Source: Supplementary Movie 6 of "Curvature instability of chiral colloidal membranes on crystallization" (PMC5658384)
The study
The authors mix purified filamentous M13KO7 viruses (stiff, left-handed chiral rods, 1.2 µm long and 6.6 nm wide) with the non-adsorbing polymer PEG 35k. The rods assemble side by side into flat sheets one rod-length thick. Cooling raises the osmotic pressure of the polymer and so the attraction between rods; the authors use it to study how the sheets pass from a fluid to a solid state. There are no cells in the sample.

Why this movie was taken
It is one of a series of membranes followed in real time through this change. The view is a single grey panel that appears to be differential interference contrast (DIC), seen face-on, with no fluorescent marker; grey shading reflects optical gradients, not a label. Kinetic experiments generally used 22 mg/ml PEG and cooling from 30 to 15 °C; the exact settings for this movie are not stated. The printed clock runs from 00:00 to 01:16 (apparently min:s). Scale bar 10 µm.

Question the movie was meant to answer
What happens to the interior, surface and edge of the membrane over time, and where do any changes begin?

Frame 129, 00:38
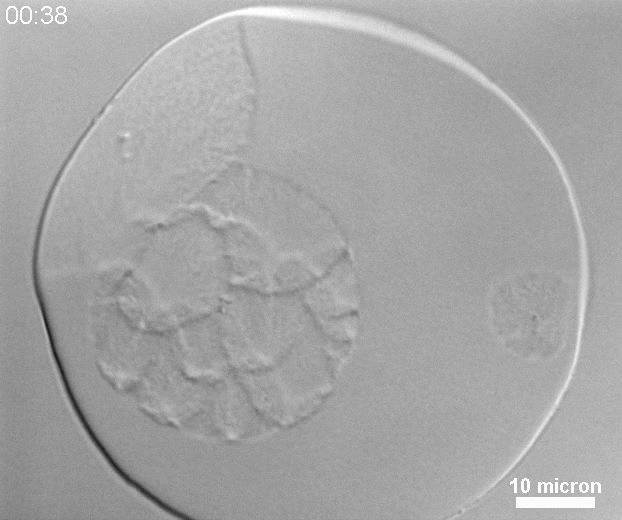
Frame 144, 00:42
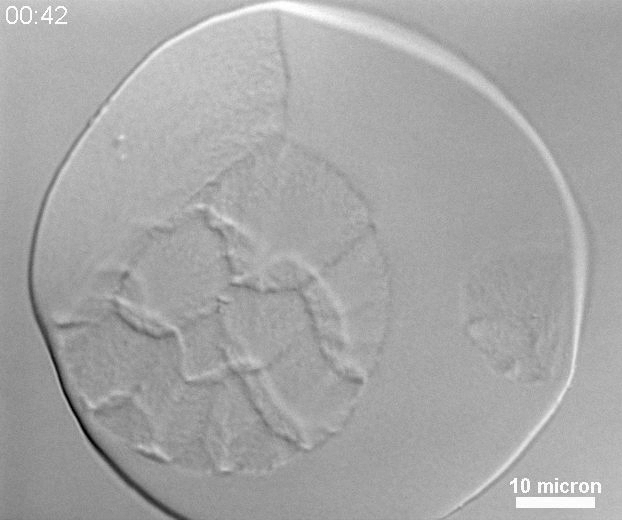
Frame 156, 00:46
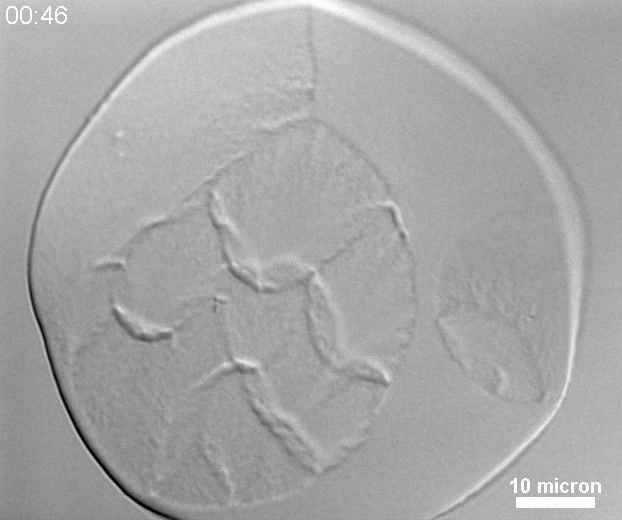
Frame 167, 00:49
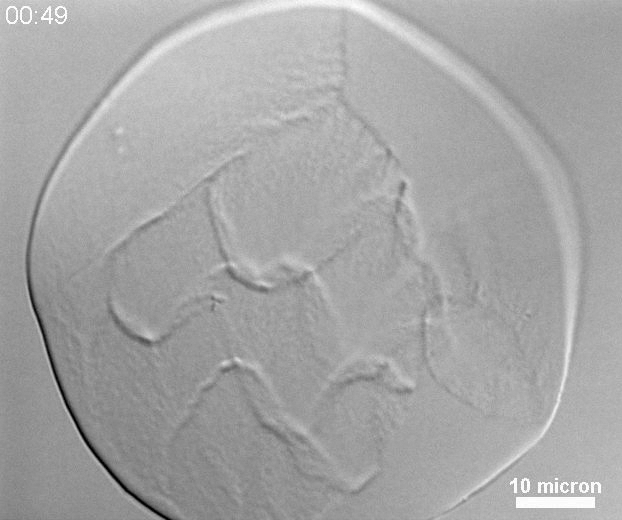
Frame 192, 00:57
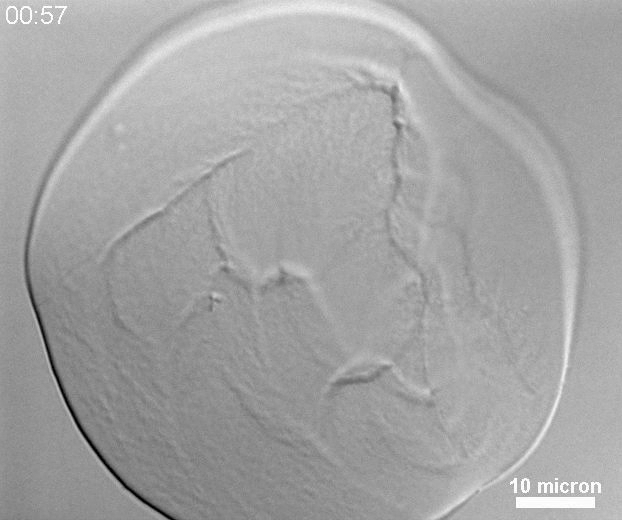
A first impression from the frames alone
A fast relaxation sweep runs inward through solid after rim contact, against the growth direction. Seen: within about 3–4 s of rim contact the rim end of the seam, then the scalloped steps, then the zigzag link deeper inside disappear, leaving fine texture over a region more than 10 µm deep. The nucleus stays in place. The affected depth implies several µm/s, faster than the roughly 1 µm/s solid front. Inference: the sweep is collective, with rods tilting or sliding along their axes without changing neighbours. The sheet would then be solid in plane while still compliant in rod tilt or height, a state the notes do not name.

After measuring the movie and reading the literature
Ridges vanish quickly once solid reaches the edge
When a growing solid patch in a sheet of virus rods touches the sheet's edge, ridges up to about 16 micrometres inside disappear within about two to three seconds; the source paper already reports this, and the inward-moving wave proposed by the first reader failed our test in this movie.

The claim that a relaxation wave runs inward failed its main test. In eight ridge segments from one contact event, time of loss does not depend on distance from the rim (rho 0.32, p = 0.44; 0.07 with another baseline), and one of the deepest segments fades first. With eight segments a weak order cannot be excluded. The test of mechanism, labelled rods during the event, cannot be run on this movie.

What is seen is fast ridge loss. A crystalline patch in a cooling sheet of chiral rods carries a network of raised ridges. Its front advanced at about 0.9 µm/s on one tracked line and reached the rim at about frames 140-146. All eight segments, 3 to 16 µm from the rim, passed half-loss between frames 144 and 152, or 2.4 s. The nucleus, rim and a distant ridge stayed sharp, so focus is not the cause. Loss is selective: a thick ridge about 12 µm in strengthened first, and the zigzag unzipped from a free end. Seven of eight segments barely moved sideways before fading; the eighth travelled with the front. That does not by itself exclude a passing grain wall, but no single such wall is visible. A before/after control agrees in direction but is insensitive: 6% of strong-ridge pixels lost on the contact side, none elsewhere or earlier.

Ridge loss after contact is clear in 2 of 5 other movies, Movies 2 and 4. Movies 5 and 7 have too few ridges to test, and nearly achiral Movie 10 has none. Ordering was measured in Movie 2 only: a weak gradient from the contact side, nominally about 30 µm/s, helped by choosing the best angle, with no significant rim-depth order.

The paper already reports the event. Its text says ridges begin to anneal at edge contact; Fig. 2e-f shows it within one second; Supplementary Note 1 says they rapidly vanish; Supplementary Fig. 7 draws clearing from the edge inward. It attributes this to lower chiral energy in the grain touching the edge. Fig. 3 shows immobile bulk rods with a small plateau attributed to tilt, and Fig. 4 shows rough membranes from several nuclei.

Contact as trigger is about 80% likely, by inference. Whether rods merely tilt and shift height, or the lattice rearranges, is untested. The finding is ordinary here: a reported event with an unsupported wave added.

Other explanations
Pattern of loss (these exclude one another):
1. Near-simultaneous release over about 15 µm, with scatter set by ridge strength. FOR: half-losses cluster at 146-149 in 6 of 8 segments without depth order; some ridges brighten first. AGAINST: one event. About 50%.
2. A travelling relaxation wave from the contact. FOR: Movie 2 has a weak gradient, 0.032 s/µm (95% bootstrap 0.013-0.055; rho 0.27, 117 blocks, neighbouring blocks treated as independent), nominally about 30 µm/s; the contact angle was chosen as the best of 24, which favours finding a gradient. AGAINST: no order in the main movie; rim-depth order in Movie 2 is not significant (rho 0.16, p = 0.08); staggered contact around the rim could give the gradient. About 15%.
3. A migrating wall of the edge-touching grain, as in Supplementary Fig. 7. FOR: ridges bow, and surviving ridges bound the cleared area. AGAINST: no single moving wall seen crossing the area. Old ridges staying in place (7 of 8) does not exclude it, since a passing wall would also erase them in place. About 35%.

Alternatives to contact as the cause:
4. Focus or sheet tilt: nucleus, rim and distant ridge stay sharp. Below 5%.
5. Ordinary coarsening that happened to coincide. FOR: earlier rearrangement. AGAINST: timing repeats in Movies 2 and 4. About 15%.

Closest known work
PMC5658384 (the source paper; opened) is the nearest and the only paper opened. Same: material, event, trigger, inward direction and a mechanism. Different: no timing by depth and no rod tracking during the event. Left as new: only that loss times in this one event show no detectable order with depth (n = 8), which is a small negative detail.
PMC8155009 (opening of abstract only, not opened): electric-field annealing of colloidal monolayers; no chiral edge.
PMC6662715 (opening of abstract only, not opened): active particles anneal a monolayer; no ridges.
Six searches found no other crystallising colloidal-membrane paper in this index; the wider literature is untested.

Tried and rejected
Per-pixel last-ridge map against rim distance (rho -0.02): mask included texture and distant ridges. Fixed-box traces: mixed movement with loss. Second front line in a check: tracking jumped to the rim; its speed is not used. Movie 2 pixel correlations: pixels not independent; blocks used instead, at 0.4 s sampling. Movie 2 lower-right quadrant by radius: no clear inward order. Before/after pixel control: right direction but insensitive (6%). Movie 5 right domain: only faint ridges before contact, nothing to time.

